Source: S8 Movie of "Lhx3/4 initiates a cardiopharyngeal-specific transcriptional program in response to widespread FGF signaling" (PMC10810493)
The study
The authors use embryos of the tunicate Ciona robusta, an invertebrate chordate, to ask how different cell lineages respond differently to the same FGF signal. They test the homeobox transcription factor Lhx3/4 by knocking it down in heart and pharyngeal muscle progenitors, and by expressing it in another FGF-responsive lineage, the anterior neural plate.

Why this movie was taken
It is one of three movies of experimental embryos, to be compared with two control movies (Dmrt>GFP alone). This live embryo was electroporated with Dmrt>GFP, which labels anterior neural plate lineage cells (bright, shown in greyscale), and Dmrt>Lhx3/4, which expresses Lhx3/4 in the same lineage. Single panel, made from confocal Z-stacks at 20× magnification; dorsal side up (towards the viewer), anterior to the left. Stated interval 20 min, from stages 15–16 (about 7 h after fertilization) through stage 25 (early larva). The file has 10 frames; whether every time point is kept is unsure. No printed clock or scale bar.

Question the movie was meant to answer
How do the labelled cells, and the tissue they form, behave over this period when Lhx3/4 is expressed in them?

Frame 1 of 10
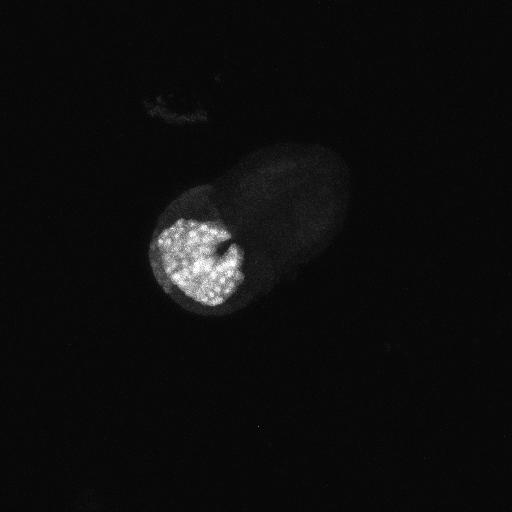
The anterior neural plate lineage of this *Ciona* embryo still forms one broad, cohesive sheet over the dorsal head. Dmrt>GFP fills this patch, while the surrounding epidermis and the stubby tail are only faintly visible. In normal embryos, the plate folds up and its flanking epidermis meets over it, with closure moving from posterior to anterior. Its posterior cells form the anterior brain (sensory vesicle), and its anterior ones contribute to the adhesive palps and the oral siphon region. FGF, acting through MAPK/ERK, helps separate these fates.

Lhx3/4 is now being driven in the same cells. The experiment asks whether this one transcription factor changes how an FGF-responsive neural lineage behaves, for instance by weakening its folding, cohesion or fate boundaries. The Dmrt promoter reports lineage, not FGF activity or Lhx3/4 level.

At this stage, the labelled cells are packed together, with bright rounded spots that are probably nuclei or individual cell bodies, and no cell has visibly left the group. A dark cleft enters the sheet from its posterior edge, probably the still-open neural groove or unlabelled neighbouring neural cells. Labelling is dense on both sides of it, so mosaic electroporation does not obviously explain the gap. Both Dmrt>GFP control embryos also begin with a notch in the rear of the labelled sheet, so the cleft at this stage is no sign of an Lhx3/4 effect.

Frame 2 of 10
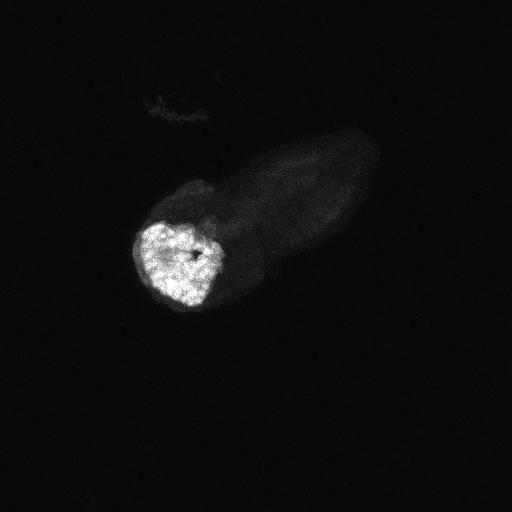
The two sides of the labelled plate have met behind the cleft, so closure is moving forward while Lhx3/4 is being driven. The notch that opened at the posterior edge is now a small hole ringed by Dmrt>GFP cells, with a faint dark line running forward from it, probably a shallow midline groove. This supports the open-groove reading over unlabelled neural cells, and the hole is probably the shrinking anterior neuropore. In normal *Ciona* embryos, actomyosin contracts the neural–epidermal junctions just ahead of the zipper and draws the folds together. That machinery seems at least partly functional here, though a shift in viewing angle could contribute.

The sheet is slightly more compact and still cohesive, with no cells leaving it. Its GFP is brighter, probably from reporter accumulation plus denser packing. The tail has lengthened, as expected when notochord cells intercalate and extend the axis, so the rest of the embryo is developing on course.

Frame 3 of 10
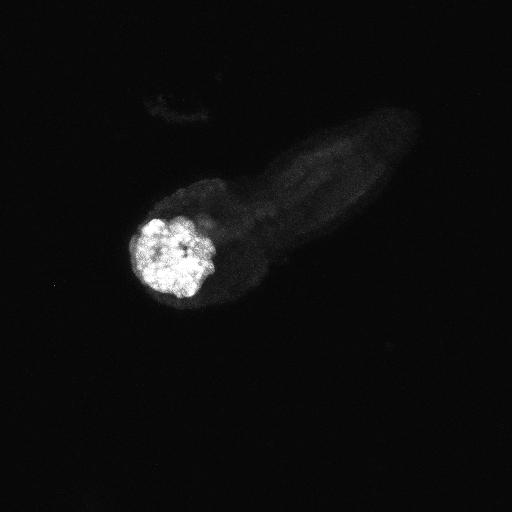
The labelled plate is rounding up, and the probable neuropore is nearly shut: the single hole has narrowed to a few small dark gaps. The plate becomes shorter on its long axis and wider on the other while its projected area stays about the same, so its cells are probably rearranging rather than packing more tightly in this view. The faint groove ahead of the hole is no longer a continuous line, leaving only a separate dim pit near the front. Closure has therefore progressed despite Lhx3/4 expression, although GFP alone can't show whether the epidermis has sealed over the top.

The margin has become more scalloped: its lateral and posterior edges now carry several rounded bulges about the size of one or a few cells. These cells may be rounding because their cortex is tenser or they hold their neighbours less tightly, or because some are dividing. Lhx3/4 need not be responsible, since the rim of one Dmrt>GFP control plate scallops in a similar way as it closes and rounds. None has detached.

The tail is longer and narrower and more distinct from the trunk, so axis extension continues. GFP has brightened further, consistent with reporter accumulation, and saturation is beginning to hide internal cell boundaries.

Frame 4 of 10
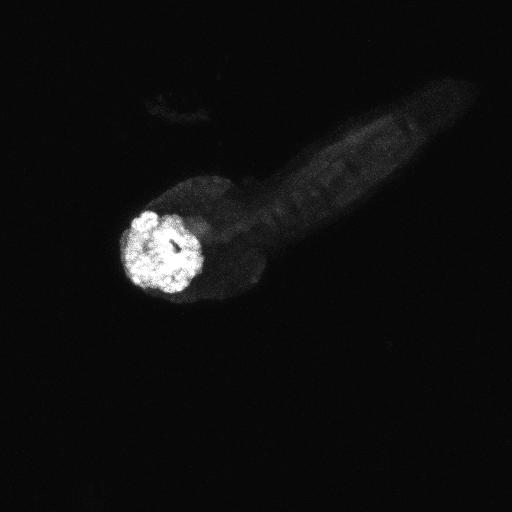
A small group of labelled cells stands out as a knob at the right anterolateral edge. The bulge there, already set off from the flank behind it, has gained a small indentation on its front side too, so about three or four rounded cells now look distinct, though their base still joins the rest. These cells may be more tightly bound to one another than to the plate, or simply rounder than their neighbours. Lhx3/4 could be changing their adhesion or motility, but one cluster on one side doesn't show that, and its attached base gives no sign that cells are leaving. The posterior margin has become smoother, so bulging isn't spreading around the whole edge.

The small gaps have merged into a sharp slit lying across the body axis, so my earlier "nearly shut" was premature. It may be a stretched neuropore, or a brain lumen opening beneath closed epidermis; GFP can't separate these.

The tail is longer, and faint crossbands now run along its core, probably notochord cells stacking in single file. Axis extension therefore continues outside the lineage.

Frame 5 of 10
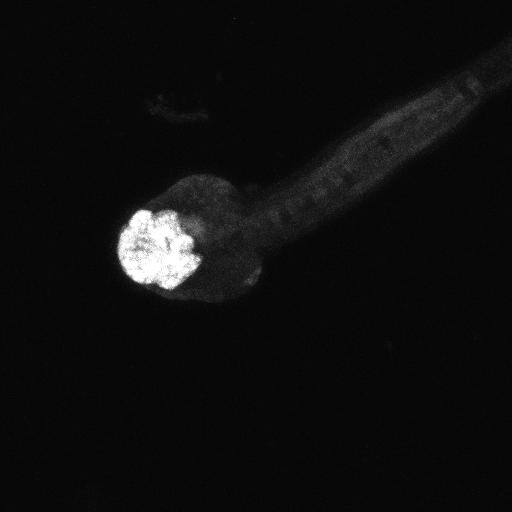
The labelled lineage is dividing into a rounded front lobe and an irregular rear lobe, still broadly joined. Indentations on both flanks mark the waist, which may follow the boundary between palp/oral-siphon precursors and the anterior brain. The lineage also divides into front and rear parts in both Dmrt>GFP control embryos, so Lhx3/4 need not be the cause.

The anterolateral knob has blended with the front lobe along its front side but still bulges as the lobe's right shoulder. The notch behind it persists and now forms one side of the waist, so the knob looks like part of this subdivision and not like cells leaving.

The rear edge has changed most: its smooth arc is now broken by a cleft between a rounded bulge and an angular projection. Its cells are probably shifting or protruding unevenly, but none has detached. The slit has shrunk to a faint trace, consistent with closure or with cells covering a lumen, though saturation could hide it.

A small separate patch at the left rear margin of the trunk, barely above background before, has brightened clearly. It lies far from the plate with no trail of labelled cells between, so the reporter has probably switched on there in other cells.

The tail now extends out of view, so elongation continues strongly outside the lineage.

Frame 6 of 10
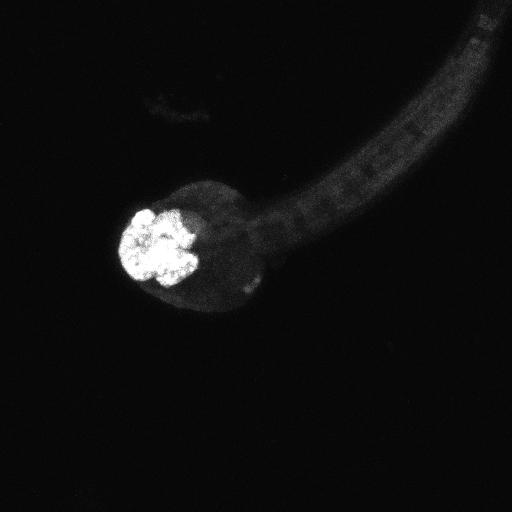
The labelled lineage is being carved into distinct cell groups while staying joined at its centre. The waist has deepened on both flanks, sharpening the front and rear lobes, and the rear cleft now reaches further in between two thick arms. These arms may be the left and right sides of the anterior brain, parted by unlabelled neural cells. Uneven contraction or weaker adhesion under Lhx3/4 could also separate them, but the rear part of one Dmrt>GFP control embryo forms two similar arms, so splitting alone is not evidence of an Lhx3/4 effect.

The anterolateral bulge remains as the front lobe's rounded right shoulder, and the notch behind it is a little deeper. It seems to be a lasting part of the boundary between the lobes; it stays attached, and cell escape is not shown.

A faint trace of the slit remains within the rear lobe, much weaker than when it was sharp. Something unlabelled is probably still there, a cavity or a cell, but it may also be closing, and saturation hides much of it. A dimmer rounded patch beside that lobe is now better defined, probably weakly labelled or deeper cells.

The tail curves more, with dark segments along its core consistent with stacked notochord cells.

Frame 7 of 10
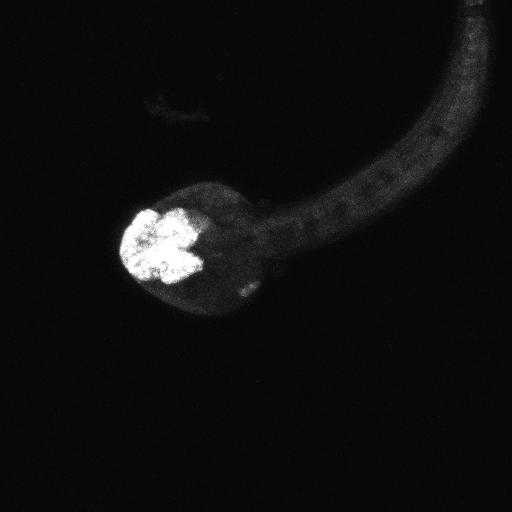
The two rear arms of the labelled lineage are spreading apart while the front lobe consolidates. The narrow rear cleft has opened into a wide V about half as deep again, and the embryo's left arm has drawn out slightly into a rearward point as the right one became blunter. The left cells are probably elongating or sliding back along unlabelled brain tissue. Such lengthening could be normal head morphogenesis, or Lhx3/4 may be altering adhesion and motility; both arms remain firmly joined at their base.

The right shoulder of the front lobe has a smoother front edge, but the notch behind it is as deep as before, so the boundary between front and rear lobes holds there. The slit has disappeared, though in near-saturated GFP its absence cannot show that a cavity has closed.

The small labelled patch at the left rear trunk margin stays in place and keeps brightening. With no visible path from the plate, it is more likely off-target reporter expression turning on locally than escaped cells; control embryos also show labelled cells on the trunk away from the plate. The trunk tapers forward and the tail bends further, so body shaping continues.

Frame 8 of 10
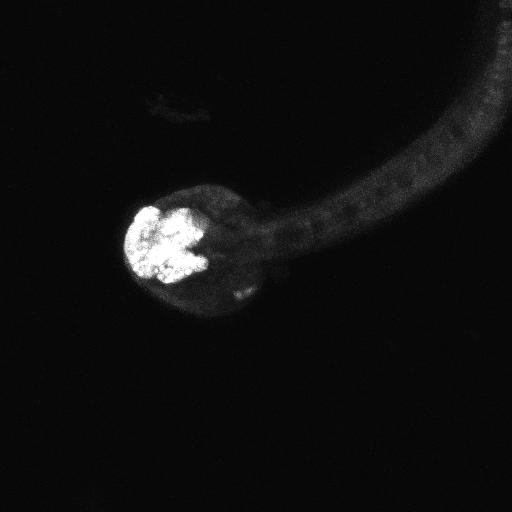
The labelled lineage mostly holds its layout over this interval, with its cells reshaping locally rather than travelling. The embryo's left arm no longer ends in a smooth point. Its tip is now a narrow, blunt finger of one or a few rounded cells, but once the slight shift of the whole head is allowed for, neither arm has reached clearly further back. This weakens my suggestion that left cells were sliding rearward; rounding or rearrangement at the edge fits better. Both arms stay joined at their base, so Lhx3/4 expression has still not visibly made cells disperse.

The waist is crisper mainly on the right flank, where the notch behind the front lobe's shoulder has deepened, while the left side is little changed. The front lobe is now a crescent at the head's tip, which suits continued separation of palp/oral-siphon and brain territories. The shoulder's persistence fits a stable boundary between the lobes better than cells that bulge and retreat.

The isolated rear patch changes shape but gains no link to the plate. The tail has swung to a gentler curve, so its bending was partly posture, not steady shaping.

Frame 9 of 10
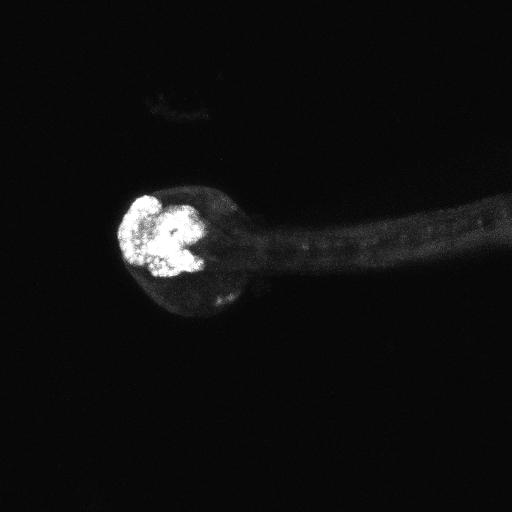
The right half of the labelled brain territory is rounding up while the lineage as a whole stays in one piece. The right arm's angular end has become a smooth, full lobe, and the dim cells beside it have merged into its bright outline. Those cells were probably deep labelled cells that have moved or turned into view, though more GFP would look similar. A small dark pit has reappeared within this lobe, near where the slit had been. It may be brain lumen or an unlabelled cell; a smaller dark spot in the left arm shows that such gaps need not all be lumen.

The right shoulder of the front lobe now bulges further, and the notch behind it remains deep. This continues the progressive separation of front and rear lobes on that side, and the bulge is still broadly attached. The left arm keeps its narrow tip. Individual rounded cells show in it because its signal is less saturated here, so weaker contacts between them cannot be inferred, and none has dispersed.

The tail has swung nearly straight and the trunk has turned with it, so part of the lobe's altered outline may be tilt.

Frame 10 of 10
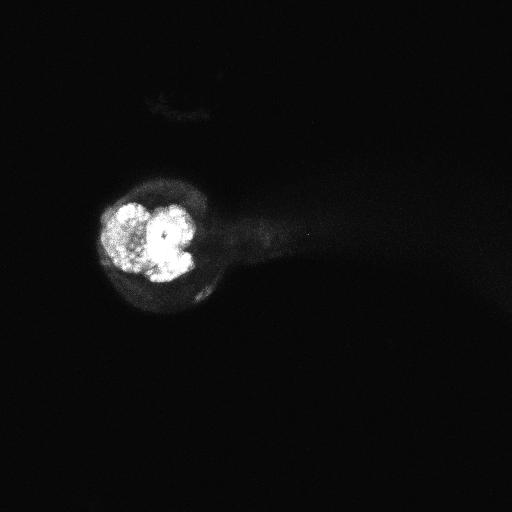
The labelled lineage ends the movie as one cohesive mass with two lobes, but the embryo has pitched, so much of the apparent reshaping is a new view. The trunk looks rounder and shorter and the tail fades out of the imaged depth, so we now see the head more from the front. The front lobe shows as a broad disc of small rounded cells around a dimmer centre. The crescent I described was therefore probably partly this lobe seen edge-on. In normal tailbud embryos, the papilla-forming row bends ventrally into a U (PMC13671656), which may contribute to this shape.

The small pit stays in the rear lobe despite the tilt, which favours a real cavity or opening, perhaps brain lumen, though an unlabelled cell remains possible. The left arm's finger has gone, which again suggests reversible shape change or tilt rather than migration.

No distinct papillae project from the front lobe. Late in the Dmrt>GFP control movies, the labelled front tissue narrows into projecting points at the head's tip, and the brain region curves around a clear unlabelled space. Neither form is seen here, which fits altered morphogenesis under Lhx3/4, but a younger final stage or this viewing angle could also hide them. The labelled cells have not visibly dispersed; GFP does not show whether their fate has changed.

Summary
In *Ciona*, the anterior neural plate folds into the anterior brain, and its front cells contribute to the palps and oral siphon region (PMC6820760); FGF helps separate these fates. Here Dmrt>GFP marks that lineage while Lhx3/4 is driven in it. Ten frames at 20 min would span 3 h, but hatching, the stage after 25, comes about 17.5 h after fertilization at 18 °C (PMC7578030). So time points were probably dropped or the movie ends earlier; only the start, about 7 h, is secure.

In frame 1 the lineage is a broad sheet notched behind. By frame 2 the notch is enclosed, and by frame 3 the sheet is a rounder, scalloped mass of about the same projected area. A waist forms in frame 5 and deepens, mostly on the right, through frame 8. It divides a front lobe from a rear lobe, probably palp/siphon and brain territories. The rear edge, smooth in frame 4, splits into two arms whose cleft deepens from frame 5 to 8. Frames 8–9 show mostly local reshaping, and in frame 10 the embryo has pitched, giving a new view. Meanwhile the tail lengthens strongly, so axis extension proceeds outside the lineage.

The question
Partly. With Lhx3/4 expressed, the labelled cells round up, largely enclose their groove, and form two joined lobes. They stay cohesive: I saw no cell leave the mass. A cleft, scalloped edges and a front–rear waist also appear in Dmrt>GFP controls, so none of these alone marks an Lhx3/4 effect. The difference is in later form. Both controls end with the front tissue drawn into projecting points and the brain region curved around a clear unlabelled space, whereas this embryo ends as a lobed, knobbly mass with only a small pit and no projections. The other two Dmrt>Lhx3/4 embryos also lack projecting front points, and one keeps a wide rear opening. This fits disturbed shaping of the tissue without dispersal, but two controls and three experimental embryos, seen from different angles and perhaps at different final stages, cannot settle it. Saturated GFP hides cell boundaries and does not report fate.

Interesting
1. The rear lobe carries a slit or pit that is sharp in frame 4, faint in frames 5–6, hidden in frames 7–8 and visible in frames 9–10 at about the same place. It could be brain lumen, a neuropore that never sealed, or an unlabelled cell. I am fairly sure something unlabelled is there, but not what. Optical sections with a membrane marker and an apical marker such as aPKC or ZO-1, in control and Lhx3/4 embryos, would tell.

2. A bulge at the right front shoulder persists from frame 3, and the notch behind it deepens to about twice its early depth by frames 8–9; the left side of the waist deepens less. This could be a normal boundary seen from an uneven angle, or local differences in tension or adhesion; confidence is moderate, because saturation and tilt alter outlines. Membrane reporters imaged at minute intervals, with myosin blocked in one group, would test this.

3. A small labelled patch at the left rear trunk margin first shows in frame 4 and brightens through frame 8 without a visible path from the plate. Its rise in place points to the reporter switching on in other cells, perhaps mesenchyme or epidermis; both controls also show labelled trunk cells away from the plate. Photoconverting plate cells and staining for tissue markers would test this.

